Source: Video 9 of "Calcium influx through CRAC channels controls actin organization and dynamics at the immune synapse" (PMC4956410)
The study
The authors let human Jurkat T cells settle and spread on coverslips coated with anti-CD3 antibody, which triggers the T cell receptor and makes the cell form a flat contact resembling an immune synapse. They film this contact to study calcium entry, the actin cytoskeleton and the endoplasmic reticulum (ER).

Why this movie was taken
It is part of the tests of how external calcium affects the ER at the contact. One live cell had spread in 2 mM calcium and was then perfused with calcium-free solution. The movie begins in calcium-free solution (label "0 Ca"); 2 mM calcium is then restored (label "2 Ca"). Left: ER-GFP, marking the ER membrane. Centre: F-tractin-P-tdTomato, marking filamentous actin. Right: merge, ER green and actin red. TIRF microscopy shows only about the 200 nm nearest the coverslip, so structures can enter or leave view by moving up or down. One frame every 5 s, played 35x faster than real time; 45 frames. Scale bar 5 µm.

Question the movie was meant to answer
Do the distribution and movement of the ER and of actin at the contact change when external calcium is restored, and if so how?

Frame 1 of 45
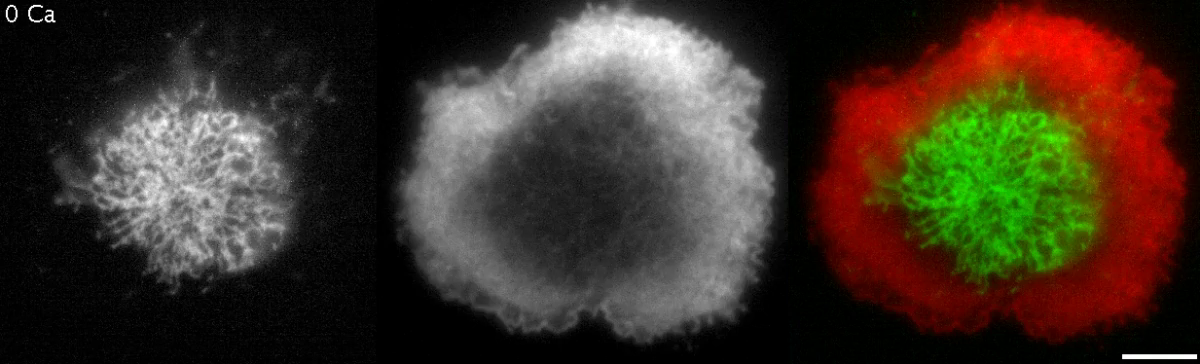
This Jurkat T cell has spread on anti-CD3, which engages its T cell receptors and makes it build a synapse-like contact. From other work, receptor signalling drives Arp2/3-dependent actin assembly at the rim, and this actin flows inward and is disassembled toward the centre. The same signalling generates IP3, which empties the ER calcium store. STIM1 in the ER membrane then reaches ER-plasma membrane junctions and opens Orai1 channels, so the position of the ER affects where calcium can enter. Calcium entry may in turn feed back on actin, and restoring 2 mM calcium will test whether it reorganises actin and ER together.

Without external calcium there is no influx, although the receptors are still engaged. The cell remains broadly spread, with F-tractin marking a wide, dense F-actin ring with a ruffled, scalloped edge around an actin-poor centre. The ER fills that centre as a fine network whose outer tubules point radially, probably along microtubules. Only a few faint ER strands reach into the actin ring, mainly on one side, so the two systems are largely segregated, perhaps because dense or inward-flowing actin keeps the ER out. Peripheral ER could also lie above the TIRF layer, and one frame cannot show flow.

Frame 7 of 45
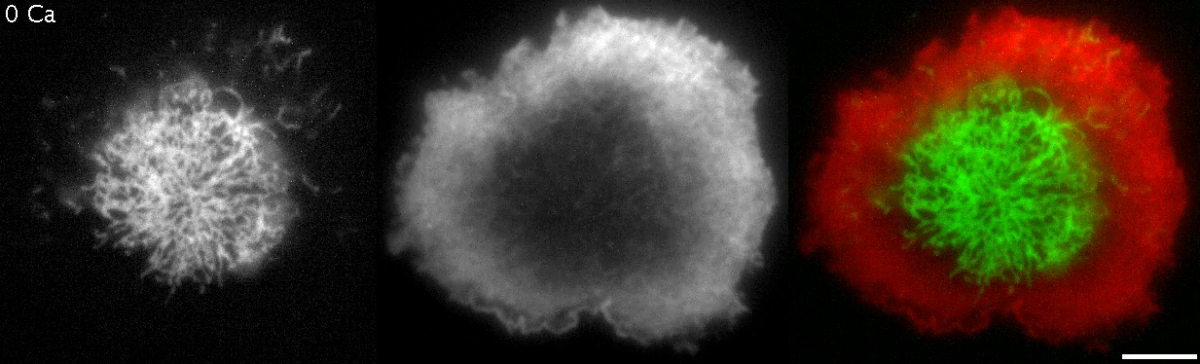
Without calcium influx, the ER keeps remodelling while its overall boundary with the actin ring holds. Over these 30 s, tubules reach out from one side of the central network, bend, and by now form arches and closed loops at the inner border of the F-actin. Closed loops could arise when tubules fuse with their neighbours, as ER tubules do in other cells, or when buckling microtubules curl them back. Inward-moving actin is a weaker candidate, because F-actin texture in the ring drifts inward at only a few nanometres per second, close to the limit of what can be measured here; movement too fast to follow between frames could still be missed.

More short ER strands also appear within the actin ring, mostly beyond that same side. They are probably parts of continuous tubules dipping into the TIRF layer rather than detached ER, so the actin-rich zone is not a complete barrier. The F-actin ring keeps its breadth and actin-poor centre while its edge ruffles and shifts locally. This is the baseline: local ER remodelling over an actin ring that is dense but barely flowing, so calcium restoration must produce more than this.

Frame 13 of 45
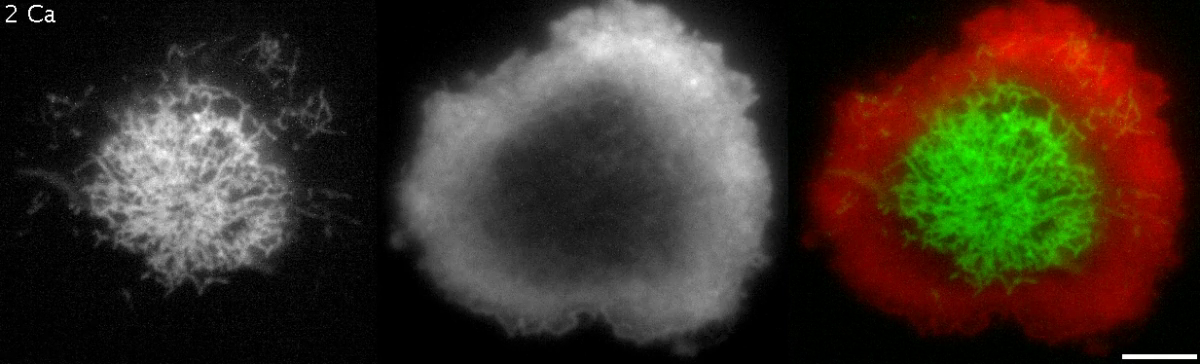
The ER sends more membrane into the actin-rich zone just as calcium returns, but this began before the switch. Late in zero calcium, short strands beyond the central network become longer, and by the first 2 Ca frame they form small branched clusters on several sides. The clusters hold nearly the same distance from the cell centre while they grow, so nothing is yet carrying them inward. The loops at the inner actin border open into a branching fringe. Tubules may be growing along microtubules, or existing peripheral ER may be settling into the TIRF layer; a slight focus shift could add to this.

If receptor signalling has kept the stores depleted, STIM1 and Orai1 should already be coupled, so influx could start within seconds of calcium arriving. F-tractin has begun to dim slightly in the last two frames, which may be the very start of a response if calcium reached the cell just before the label changed, although its texture also softens a little, as a small focus change would do. F-actin still forms a broad ring around an actin-poor centre about 12 µm wide. The central ER has not yet spread or contracted.

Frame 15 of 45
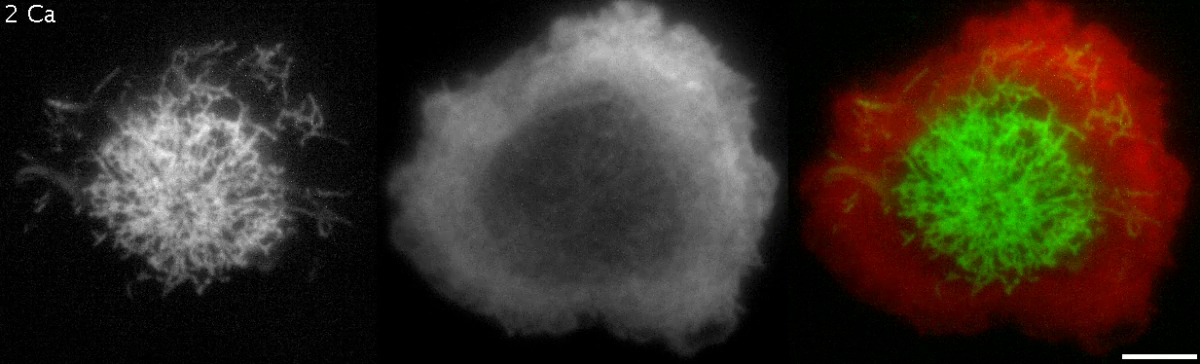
The cell redistributes F-actin within about 10 s of calcium's return. F-tractin fades by almost a fifth across the outer ring, and at the same time rises by about half in the actin-poor centre, where the ER lies. The central ER-GFP does not brighten with it, so the cell has not simply settled closer to the coverslip. In other cell types, calcium influx disassembles cortical actin and makes the formin INF2 build filaments on the ER within seconds (PMC5140269). This cell may be doing the same, or F-tractin released from the rim may be spreading through the cytoplasm; the frames do not separate these. The inner border of the ring sharpens, and the edge ruffles and bulges without retracting. Image sharpness is maintained, so focus loss is an unlikely cause.

The ER clusters in the actin zone also change behaviour. On several flanks, clusters that had held their distance now shift toward the centre by about 0.5 µm in 10 s, as if the actin around them had started to flow inward. At the same time individual strands lengthen from them, including a straight strand on one side, probably along a microtubule. The strand growth began in zero calcium and is weak evidence for a calcium response, but the inward shift did not. The dense central ER holds its place.

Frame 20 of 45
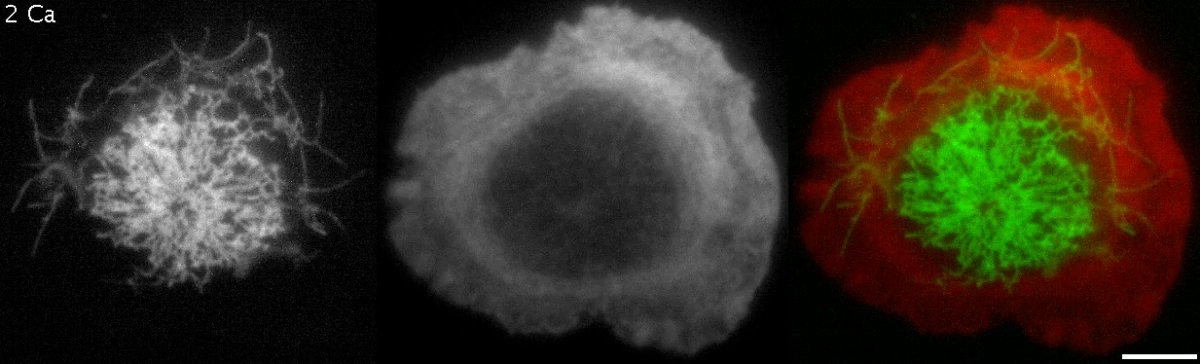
About 35 s into restored calcium, the cell has divided its broad F-actin ring into two zones and set it flowing inward. F-tractin is down by roughly 30% across the outer lamella and persists in a narrower band around the actin-poor centre, with curved bands between them that move inward at about 30 nm/s, where almost no drift was measurable before. The cell is not retracting, because the margin advances into a former notch on one flank and becomes smoother there. Calcium influx is probably speeding actin turnover in the lamella and its inward flow, perhaps through myosin. The rise of F-tractin in the centre was a pulse: it peaked after about 15 s and has now mostly faded, leaving a small F-actin aster over the middle of the radial ER. An aster there could mark the centrosome, which can nucleate actin in lymphocytes (PMC4802043).

The peripheral ER moves in two ways at once. Its branched hubs travel with the actin, about 1 µm closer to the centre over these 25 s, while straight tubules grow outward from them and several reach toward the edge. The hubs are probably being swept by the flow, and the tubules growing or sliding along microtubules, as ER follows microtubule tips in another movie of this study. A brief focus loss does not explain it, since both trends continue after sharpness returns. The central ER stays in place.

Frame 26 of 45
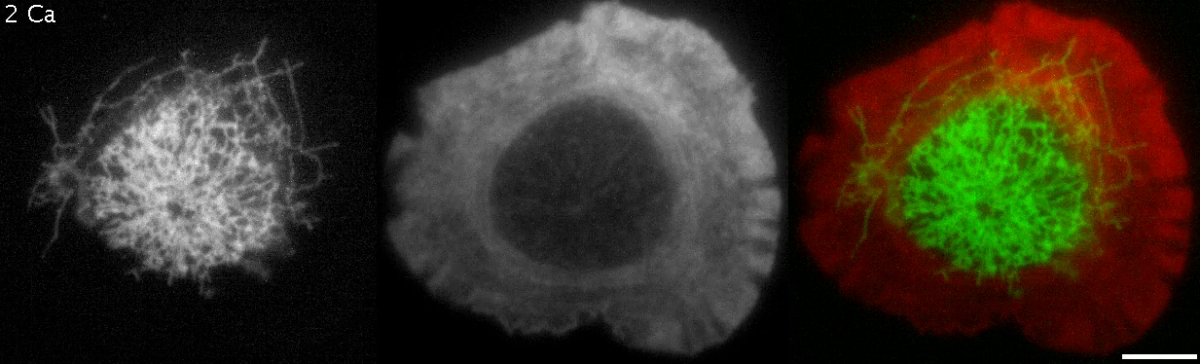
About 65 s into restored calcium, the cell is pulling its peripheral ER inward along with the actin. A straight tubule lying across the actin zone drifts sideways toward the centre by nearly 2 µm in 30 s. Along the same lines, F-actin bands move inward in parallel with this and neighbouring ER tubules, at about 30-50 nm/s for both. Sideways drift and bending are hard to explain by sliding along a fixed microtubule, so inward actin flow is most likely sweeping and buckling the tubules, or the microtubules carrying them. On both flanks the long radial tubules shorten, and one bows into a loop, so inward sweep is now outpacing the outgrowth that had extended them.

F-actin closes in around its depleted centre, which narrows by about 1 µm to roughly 11.5 µm, giving a rounder, sharper inner border edged by fine arcs, perhaps through myosin contraction. In Jurkat synapses such arcs carry myosin 2 (PMC5560663), though it is not labelled here. The margin stays spread but gains narrow radial clefts, possibly folds in a tensioned lamellipodium. The dense central ER holds its place, while the peripheral network is crowding toward it.

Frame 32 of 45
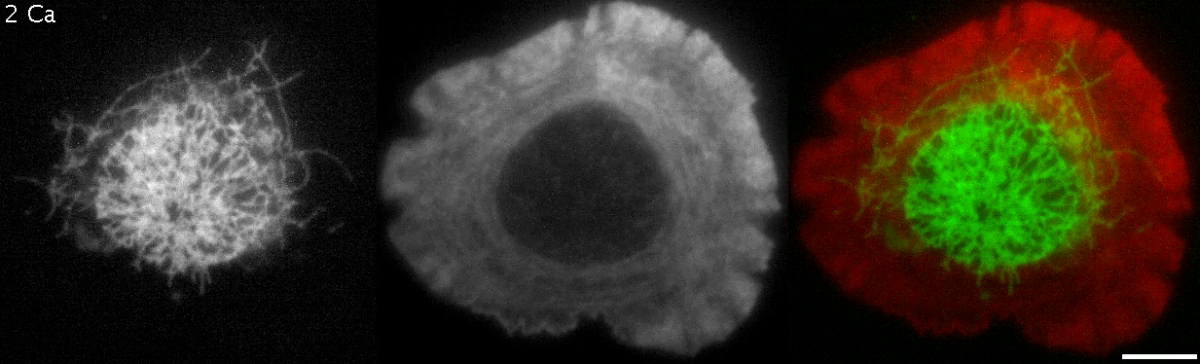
About 95 s into restored calcium, the cell is organising its F-actin into two more distinct zones. Fine arcs of F-tractin become clearer and more concentric around the actin-poor centre, which narrows by another 0.7 µm as the arcs keep flowing inward at about 20 nm/s. At the margin, actin-rich lobes now stand out from a paler zone behind them. On one flank several narrow clefts rearrange, leaving a wider notch between lobes. Because the rim remains rich in F-actin, calcium has not simply shut off assembly there. More likely, Arp2/3-driven assembly continues at the edge while older filaments gather into contractile, myosin-bearing arcs. In another cell of this study, the Arp2/3-pathway protein Abi1 returns to a thin line at the rim when calcium is restored, which fits assembly confined to the edge.

The inward ER sweep continues but is slower and uneven. Long tubules running along the arcs shift closer to the centre, and one flank's branched hub moves in and opens into bent strands and loops, as expected if moving actin buckles them. On the opposite flank, however, a curved tubule extends toward the edge, so outward growth or sliding still competes with the inward drift. The dense central ER stays in place.

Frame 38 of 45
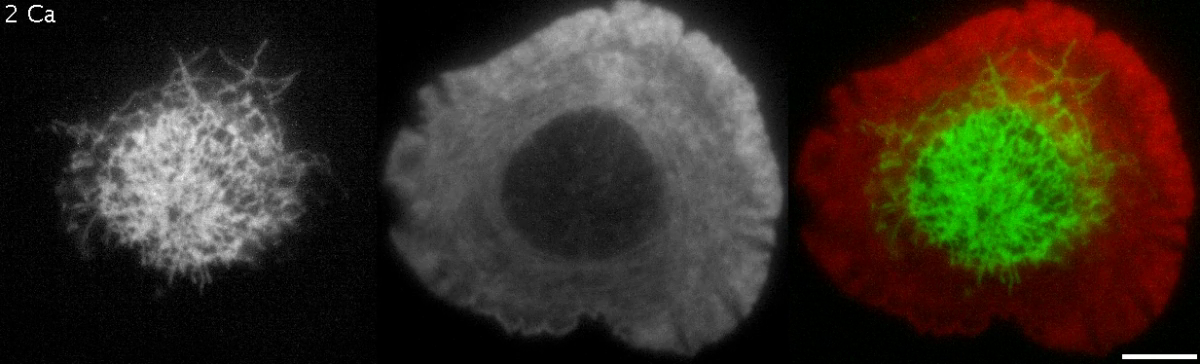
The cell keeps drawing its peripheral ER inward, about 2 min after calcium's return. On one flank the outermost tubule shortens within 10 s to an isolated ER-GFP fragment, which creeps slightly inward and then disappears. The tubule has probably retracted or partly lifted out of the TIRF layer; the fragment was visible too briefly for slow actin flow to have carried it far. The branched hub behind it moves inward by about 0.5 µm and compacts. The long tubule lying along the arcs joins the central fringe. The tubule that had extended on the opposite flank shortens and fades, but a faint new strand reaches out from the same place by the end, so outgrowth there repeats in short bursts. One sector still holds two branched tubules in the actin zone, perhaps anchored on microtubules.

F-actin closes in further, but more slowly, narrowing the actin-poor centre by about 0.5 µm while the lamella flows inward at about 20 nm/s. Contraction or continued inward flow would do this. The arcs look less distinct, while the rim stays actin-rich and retreats only locally. Actin and ER are therefore converging on a denser central ER, without collapse of the contact.

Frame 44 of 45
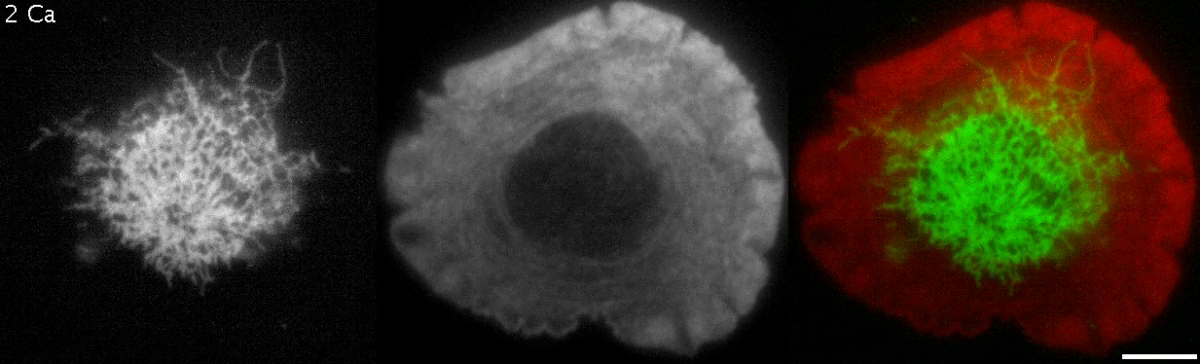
About 2.5 min after calcium's return, the cell has largely settled into its reorganised state, with ER outgrowth and inward compaction continuing together. The actin-poor centre has nearly stopped narrowing, at about 10 µm. The F-tractin arcs around it keep moderate contrast and still move inward at about 20 nm/s in the lamella, so flow has not ended. A centre that holds its size under this flow suggests that filaments are disassembled about as fast as they arrive there. The rim stays actin-rich and lobed.

Peripheral ER remains highly mobile. In the sector that kept its branched tubules, straight tubules bow within about 15 s into hooks and a near-closed loop whose outer parts stay out in the actin zone, while their shared base moves inward by about half a micrometre. Buckling by inward actin flow fits this, though growth along curved microtubules could add to it. One thin tubule shoots toward the margin and breaks up in view within about 10 s, leaving a small distal spot that is still visible near the edge. On another flank a branch extends outward as strands beside it fade or compact. Such fast reversals suggest microtubule-based growth and retraction, or movement through the TIRF layer.

Convergence is therefore partial: calcium's return is followed by tighter actin organisation and inward ER bias, but this one cell cannot prove cause.

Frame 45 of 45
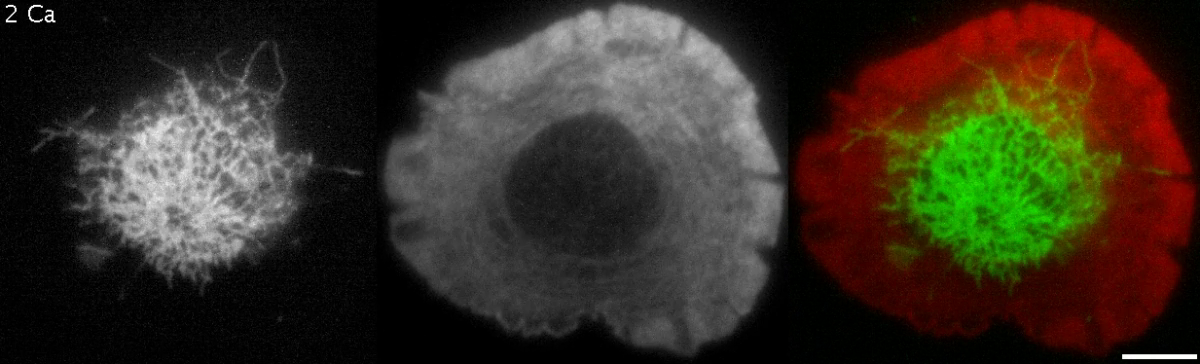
In the last 5 s, the cell extends ER back toward its edge. A thin tubule beyond the central fringe, only a short faint fragment a frame earlier, becomes a longer, brighter strand whose tip lies about 0.8 µm farther out, in line with a radial cleft in the actin rim. That displacement is compatible with microtubule-based growth or sliding. However, the strand also becomes visible closer to the cell center, so part of an existing tubule has probably settled into the TIRF layer. The nearby bent tubules hold most of their shape, and the F-actin arcs, lobed rim and actin-poor center barely change.

Over the whole movie, calcium's return is followed by clearer actin arcs, a tighter actin-poor center and a net inward shift of much peripheral ER, with outgrowth persisting. This fits calcium-stimulated actin reorganization that carries ER inward, perhaps limiting where STIM1 can reach Orai1. Neither calcium nor these proteins is imaged here, and one cell without a control cannot establish cause.

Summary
T cell receptor engagement keeps this Jurkat cell spread, with an F-actin ring around an actin-poor centre filled by ER. In zero calcium (0-55 s), ER tubules loop and short strands enter the actin zone, but the actin barely flows. Calcium returns at about 60 s. Within 10-15 s F-tractin falls across the ring and rises briefly in the centre, and peripheral ER clusters start moving inward. By 95 s the outer lamella is about 30% dimmer, its actin flows inward at about 30 nm/s, and straight tubules have grown outward from the moving ER hubs. By 125 s arcs border a rounder actin-poor centre, and ER tubules drift inward beside actin bands at matching speeds. By 185 s much peripheral ER has shortened or compacted. From then to 220 s the centre nearly stops narrowing while flow, bowing and outgrowth persist. The cell never retracts; its contact grows by several percent and its rim stays actin-rich. Calcium influx probably promotes actin turnover and inward flow that sweeps ER, while microtubules probably support outgrowth. Calcium, myosin and microtubules were not imaged.

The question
Yes, both distribution and movement change. F-actin goes from a broad, diffuse, nearly static ring (frames 1-13) to concentric arcs flowing inward at 20-30 nm/s around a sharper, smaller centre (frames 17-45). ER clusters hold their distance before the switch, then on three flanks move inward at about 40 nm/s from frames 13-14. Individual tubules extend from them until about frame 20, after which most peripheral ER compacts (frames 20-38), with local outgrowth persisting (frames 38-45). The central ER stays in place. ER entry into the actin zone began before the switch, so that part is weak evidence. Bleaching does not explain the F-tractin loss, which is confined to about 25 s and then stops, nor does focus, since sharpness holds. One cell without mock perfusion shows timing rather than cause, but in another cell of this study (Video 6) removing calcium brightens F-actin, and restoring it dims F-actin and raises inward flow from about 4 to 24 nm/s.

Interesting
1. The actin-poor centre narrows from about 12.5 to 10 µm, but the dense ER stays near 12 µm, so arcs come to overlap the ER's edge (frames 1, 38, 45). Dense actin may therefore not simply exclude ER, and central ER may be anchored. The overlap is fairly certain, the anchoring a guess. Test: 3D imaging, and loss of STIM1 or other ER-plasma membrane tethers.

2. Peripheral ER hubs are swept inward while tubules grow outward from them (frames 14-20). Flow and microtubule-based growth may compete, with flow dominating later. The matching speeds of ER and actin make the sweep fairly certain; the microtubule role is inferred. Test: image microtubules and ER together, with nocodazole, Arp2/3 or myosin inhibition and mock perfusion.

3. F-tractin in the centre rises by about 60% within 15 s of calcium's return and falls back by about 35-65 s (frames 13-26), while the ring dims and does not recover. This resembles the calcium-triggered, INF2-driven assembly of actin on the ER seen in other cells (PMC5140269), but could be released F-tractin spreading through the cytoplasm. The pulse is fairly certain here, but it is not obvious in Video 6. Test: INF2 loss, with a soluble fluorescent protein as control.

4. As the pulse fades, an F-actin aster with faint spokes remains close to a small gap in the radial ER (frames 17-26). This could mark the centrosome; ER bleed-through is unlikely because ER-GFP is low in the gap. Moderate to low confidence. Test: label the centrosome and microtubules.

